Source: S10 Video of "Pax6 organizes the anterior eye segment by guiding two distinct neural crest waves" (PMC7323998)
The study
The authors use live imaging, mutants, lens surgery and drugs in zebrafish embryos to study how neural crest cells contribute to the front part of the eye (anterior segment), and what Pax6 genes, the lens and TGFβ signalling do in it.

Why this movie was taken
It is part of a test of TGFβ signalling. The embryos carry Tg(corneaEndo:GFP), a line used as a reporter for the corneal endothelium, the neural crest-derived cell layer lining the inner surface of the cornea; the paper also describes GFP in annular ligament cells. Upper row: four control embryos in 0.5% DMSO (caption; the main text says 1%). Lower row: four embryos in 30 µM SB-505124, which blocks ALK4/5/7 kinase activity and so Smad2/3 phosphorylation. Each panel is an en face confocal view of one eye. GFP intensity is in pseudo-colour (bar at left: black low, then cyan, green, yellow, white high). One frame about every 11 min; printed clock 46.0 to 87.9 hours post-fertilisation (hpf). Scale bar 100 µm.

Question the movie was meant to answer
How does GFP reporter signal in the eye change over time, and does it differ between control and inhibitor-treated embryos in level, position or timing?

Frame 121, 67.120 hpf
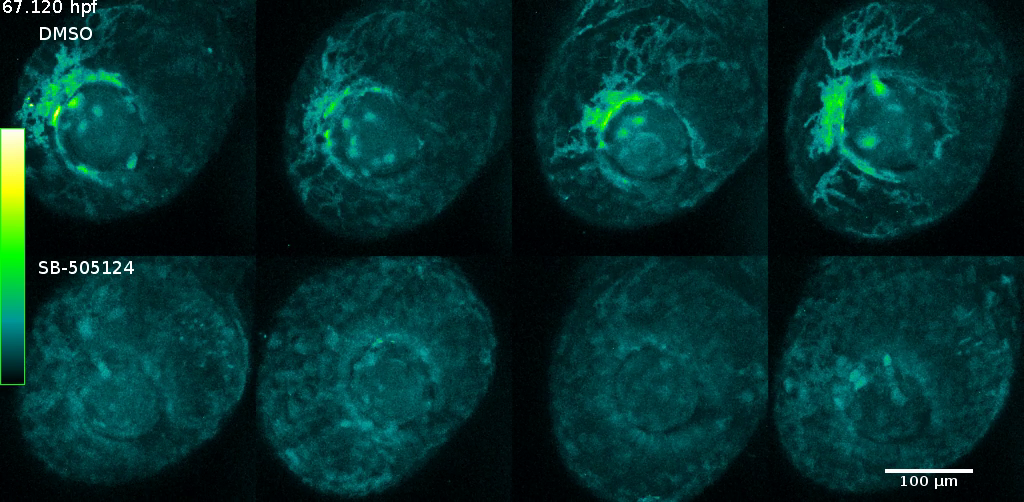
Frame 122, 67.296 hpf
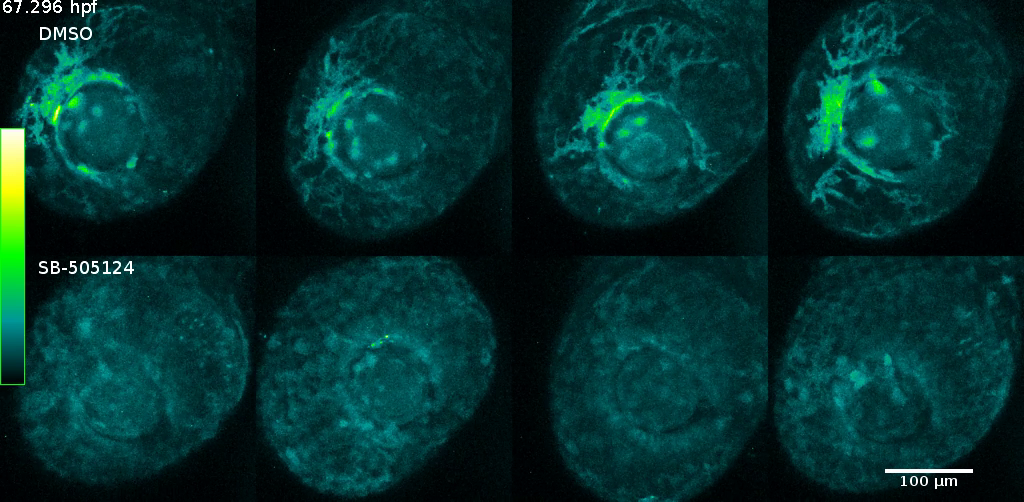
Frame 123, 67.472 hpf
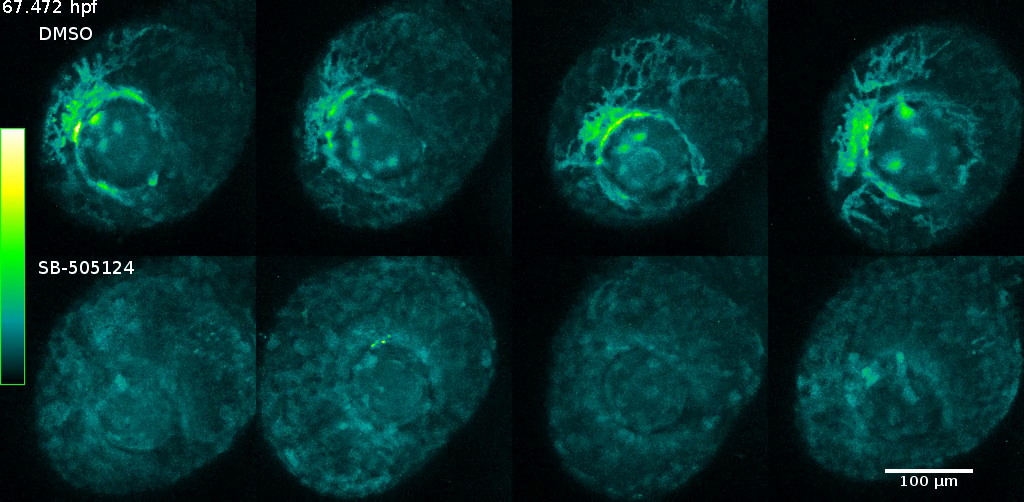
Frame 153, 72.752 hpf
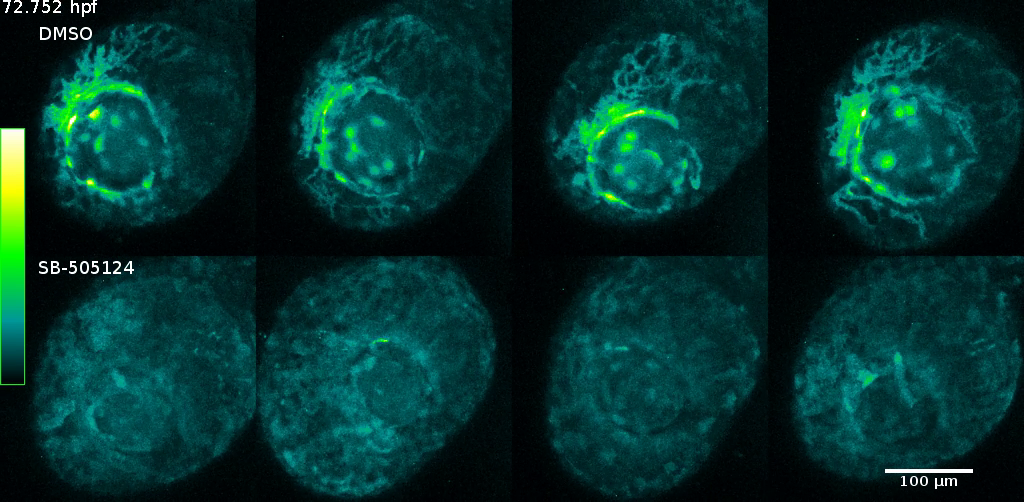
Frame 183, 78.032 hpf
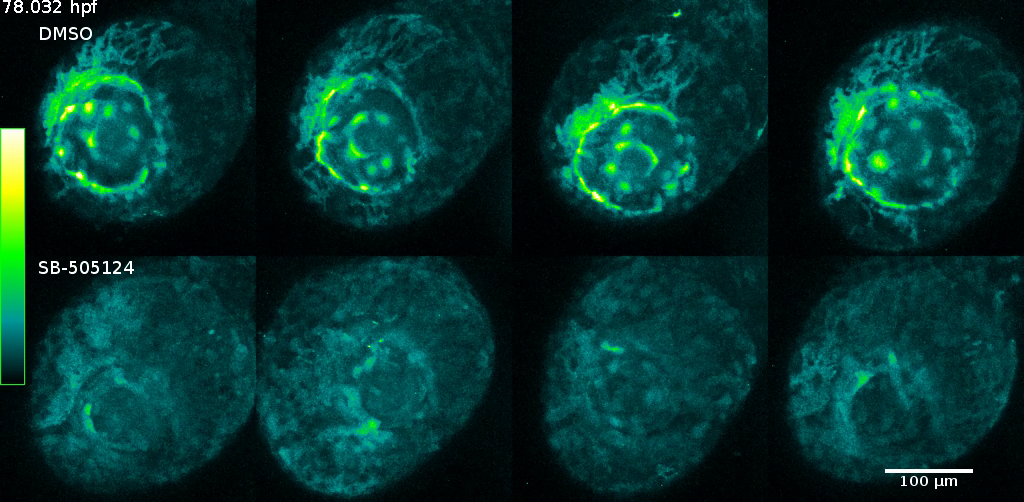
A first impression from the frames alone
The inner band forms along the edge of a round zone already faintly visible, suggesting a border around a lens-cornea contact area. In the close-ups, a faint disc about half the lens width stands out inside the third control lens at about 66-67 hpf (frames 116-121), before any bright band. A short arc lights up on its edge by about 71 hpf and nearly encircles it by 87.9 hpf, with compact spots set just outside. The centre does not fill. The band therefore follows an existing boundary. Inference: the lens may bulge through the pupil and press on the cornea, so endothelial cells pile up or stand edge-on around a contact zone they cannot cover. Alternatives are refraction by the lens core, or a sheet bending over the bulge while thin central cells stay below detection.

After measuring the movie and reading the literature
Corneal inner ring: no earlier filled disc found
In one of four control zebrafish eyes a nearly closed inner ring of corneal reporter signal forms over the lens, but I found no filled disc before it, and the paper already shows and names such rings.

The corneal endothelium of zebrafish starts as a few GFP-positive cells over the lens and spreads to line the cornea. The first reader saw a bright inner ring form on the edge of a faint disc and suggested a border where lens and cornea touch.

The decisive test, optical sections at 65-88 hpf, cannot be run on a projected movie. What can be seen is this. One of four control eyes forms a nearly closed inner ring, 23-25 um in radius, around a dim centre that does not fill by 88 hpf. A second forms a C; the other two keep mainly spots. A whole-eye jump at frames 122-123 does not create the figure.

I found no filled disc that comes first, in 0 of 4 eyes. In eye 3 the rim strengthens from frame 98 to 119 while inside and outside hardly differ; a weak inside excess appears at frames 119-122, with the rim and not before it. The start is uncertain: random sectors in other lenses match the frame-110 rim in 15-43% of draws, and the frame-119 rim in 1-17%. So the faint disc is most simply the young ring at low brightness, but that rests on one eye.

The contact explanation lacks support. Later control micrographs show endothelium between stroma and lens, and at 120 hpf a continuous sheet crosses the centre. These later stages do not rule out a temporary border. In S8 the wild-type upper centre is GFP-positive and gets brighter, although its lower part stays dim. In the pax6b-/- eye a central dark area grows about 2.2-fold, which contact, cell loss, drift or clipping could all give. My measure in the lensless eye showed no growth, so that eye is not evidence against contact.

An optical part cannot be dismissed. In S8 wild type a bright band splits and a smooth dark gap opens between rim and centre before a later jump. I could not show that the gap crosses a fixed cell boundary.

The source paper titles Figure 5 with the concentric ring pattern, shows a ring closely resembling eye 3 in Fig 10O, and tentatively attributes rings to division and migration. What remains beyond the paper is only a time course of brightness and the variation among four eyes. The likely reading is ordinary uneven assembly of this cell layer; cells, thickness and cause are untested. Interest is low.

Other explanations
1. Border of a lens-cornea contact zone that cells cannot cover, about 0.1. For: lens bulges towards the cornea (Fig 6B,F). Against: endothelium lies between stroma and lens in control TEM (S3 and S10 Figs) and covers the centre at 120 hpf (Fig 5C'-C'''), but these are later stages. Required tests not available: sections at 65-88 hpf, lens removal with this reporter. S8 lensless eyes do not decide it: my dark-area measure was flat (21,669 to 23,204 px) and may merge with background, so I withdraw the claim that a dark hole develops there. In pax6b-/- the dark area grew from 8,968 px (frame 21) to 20,018 px (frame 103; 1 eye), compatible with contact, cell loss, drift or clipping.
2. Optical, projection or mounting effect, about 0.2. For: in S8 wild type a bright band splits and a smooth dark gap opens between rim and centre from about frame 55-60, before the frame 72-75 jump (left gap 62-76 down to about 30, while centre rises). Against: eye 3's ring is bright before and after its jump and differs between eyes in the same movie. My earlier statement that the oval cuts across a persistent cell boundary is not shown: the boundary measure was valid only from frame 51 to 96.
3. Lens-core edge, about 0.05. For: fibre organelle loss is apparent by 72 hpf. Against: the figure moves with corneal spots, a weak test of depth.
Remaining probability: mixtures or unknown.

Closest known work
Nearest: PMC7323998 (source, opened): same reporter and stage, reports concentric rings and later full coverage. Left as new: only the brightness time course of the inner ring and its variation among four control eyes. PMC1183199 (passages opened): histology with a flattened mesenchymal layer by 36 hpf and a chamber shallow at the centre above a large spherical lens; no ring or reporter. PMC4334901 (passages opened): pax6b mutants with almost no anterior chamber, cornea apparently touching the lens and disrupted endothelium at 7 dpf; a mutant defect, not a normal ring. PMC10079958: abstract only, not opened.

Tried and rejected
Edge-step disc fit: unstable before frame 112, radius biased by spots. Arc fit: radius stuck at the search limit, centres and coverage not used; null scores 0.023-0.040 against 0.053 in eye 3. Ring fit at frame 150 landed on the wrong structure. Depth from parallax: inconclusive. Onset at frame 110: failed the random-sector null. S8 persistent cell boundary and S8 growth of the dark area in lensless eyes: not demonstrated. Six literature searches found nothing closer.

